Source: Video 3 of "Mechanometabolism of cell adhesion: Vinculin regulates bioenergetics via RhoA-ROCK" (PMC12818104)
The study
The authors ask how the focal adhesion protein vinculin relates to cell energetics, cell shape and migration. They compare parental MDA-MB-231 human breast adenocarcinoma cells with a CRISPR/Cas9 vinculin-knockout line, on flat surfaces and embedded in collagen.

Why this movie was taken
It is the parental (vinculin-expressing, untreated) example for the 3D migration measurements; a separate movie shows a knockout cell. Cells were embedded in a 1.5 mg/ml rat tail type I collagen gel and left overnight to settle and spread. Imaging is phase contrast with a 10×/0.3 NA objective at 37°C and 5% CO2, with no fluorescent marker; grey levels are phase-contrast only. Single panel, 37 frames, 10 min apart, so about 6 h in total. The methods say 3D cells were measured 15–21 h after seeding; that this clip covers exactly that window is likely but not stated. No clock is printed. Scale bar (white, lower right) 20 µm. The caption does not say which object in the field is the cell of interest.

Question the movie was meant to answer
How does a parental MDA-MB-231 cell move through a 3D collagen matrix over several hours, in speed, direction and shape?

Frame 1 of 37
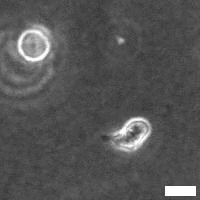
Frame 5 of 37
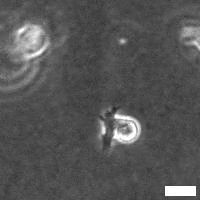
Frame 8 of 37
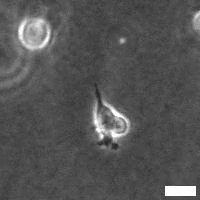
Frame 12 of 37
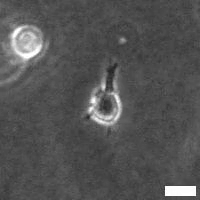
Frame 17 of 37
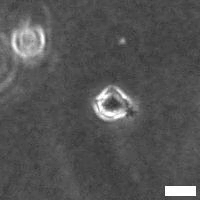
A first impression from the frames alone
A three-pronged fan collapses and re-forms at nearly the same places in the gel. Seen: the frame 6 fan has three prongs. It is lost through frames 7-9 (one process, then a displaced spike, then two stubs). In frame 10 three prongs return, with sideways tip positions that match frame 6 to roughly 1-2 µm by eye, although the body has moved and changed shape. The two frame 9 stubs also sit near two of these lines. Inference: protrusion sites may be set by fixed fibres or by adhesion remnants in the matrix, not chosen afresh. This would recast the repeated 'front switching' as sampling a small set of paths fixed in the gel. Chance is possible with so few prongs.

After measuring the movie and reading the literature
Three-pronged cell front re-forms: partial match
A cancer cell in collagen shows a three-pronged front at two times 40 minutes apart, but once stage shake is removed only one of the three prongs clearly returns to near its old place after leaving bare gel, and over six hours its protrusions revisit old spots only slightly more often than chance allows.

A parental breast cancer cell in soft collagen puts out a fan of three dark processes in frame 6 and another in frame 10. The first reader proposed that the second grew back at the same places in the gel, so that the matrix sets the sites. What could not be tested comes first: no fibre or adhesion is visible at 10×, and the knockout movie is too out of focus to serve as a comparison. The cause therefore stays open.

The stage shakes by about 2 px between the two frames, and the gel texture and an immobile speck agree on it. After correction the sideways tip positions differ by 0.7, 2.7 and 1.2 µm, so the eye estimate was good. Lengthwise, the left prong ends almost 10 µm further out. A fan carried with the body fits as well as one fixed in the gel (mean 5.3 µm both ways). Only 1 of 3 prongs was really lost: the right one leaves bare gel for three frames, then a tip reappears 2.4 µm from its old position. The left site is dark in frame 8, and a process lies near the middle one in frame 7.

Over the whole movie, at delays of 30-50 min, 14 of 252 tip comparisons fall within 3 µm. Random turning about the body gives 6.6 (p = 0.011); turning within 30° gives 9.6 (p = 0.08), and a 2 µm tolerance shows nothing. With the same nulls, planted reuse in 15% of tips was caught in 11-15 of 15 runs, but 10% in only 8-11. Heavy reuse is unlikely; slight reuse could be missed.

Some results speak for the gel. Matches are commoner in gel than in body coordinates (14 against 3), and 13 of the 14 were interrupted, so a prong simply staying does not explain them. That interrupted count is not clearly above a null that keeps the front's direction (p = 0.07-0.15). Others speak against: at 40-80 min, tips lie on average further from earlier sites than under rotation.

The paper figures I viewed use 3D cells for migration, shape and metabolic measurements and do not map protrusion sites. The nearest opened paper, PMC4589685, already shows that collagen fibre alignment orients protrusions.

My judgement (inference): a front that keeps its direction plus a partly lucky match, about 60%. Weak guidance by local fibres would be a new instance of known contact guidance. Front switching along a small fixed set of paths is not supported in this one cell. Collagen reflectance with an actin marker at 1 min intervals would decide.

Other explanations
1. Protrusions guided by fixed fibres (about 20%). For: known contact guidance, the right prong's return over bare gel, 14 gel-frame against 3 body-frame matches. Against: excess not clear once front direction is kept (p = 0.08-0.10); texture along the six shafts is at percentiles 18-91 of random lines, although 10×/0.3 NA cannot resolve fibrils, so this test is weak.

2. Adhesion remnants or channels left by the earlier fan (about 8%). For: the same returns. Against: no marker; indistinguishable from fibres here. A stub within 1.7 µm from frame 10 to 13 was never absent, so it shows staying, not returning.

3. A prong that left the focal plane and came back, not retracted (about 12%). For: one plane, 10 min steps. Against: cell and speck stay fairly sharp. Not tested.

4. Stage jitter making the match: rejected; correction moves tips by about 2 px.

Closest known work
Nearest, opened: PMC4589685. Fibre alignment predicts protrusion orientation in 1-6 mg/ml collagen (HT-1080); at 1 mg/ml protrusions keep the original axis for 12 h; motility trends similar in MDA-MB-231; cells 'do not typically turn to retrace'. Same: gel guides protrusions. Differs: orientation, not return of single tips to a site. Left as new: at most a few tip returns in one cell.
PMC4643399 (opened): fibroblast protrusions often follow bundled fibres; adhesions retract in pliable reticular gels. Differs: fibres and adhesions imaged; no site reuse in passages read.
PMC5893312 (opened): highly branched dynamic protrusions in 3D collagen (HT-1080). Differs: counts and branching only in passages read.
PMC12757058 (opened): branched cells on hexagonal networks, arms compete in seesaw. Differs: imposed pattern, macrophages and endothelial cells.
PMC5662575 (abstract only): individual protrusions guided by local fibre orientation.

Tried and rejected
Stage jitter as cause: corrected. Speck-only registration: differs from texture by about 1 px rms in x, replaced. Image shift scan: no gel-locked optimum, but contaminated by the body edge. Pairwise rotation null and its positive control: too liberal, replaced by one rotation per frame with a matched control. My first reading that persistence explains the late matches: narrowed, because 13 of 14 were interrupted. Texture as fibre proxy: no signal, underpowered. Video 4: detector fails out of focus. Tips were marked by eye, not blind; the 252 comparisons are not independent and several lags and tolerances were tried without correction.

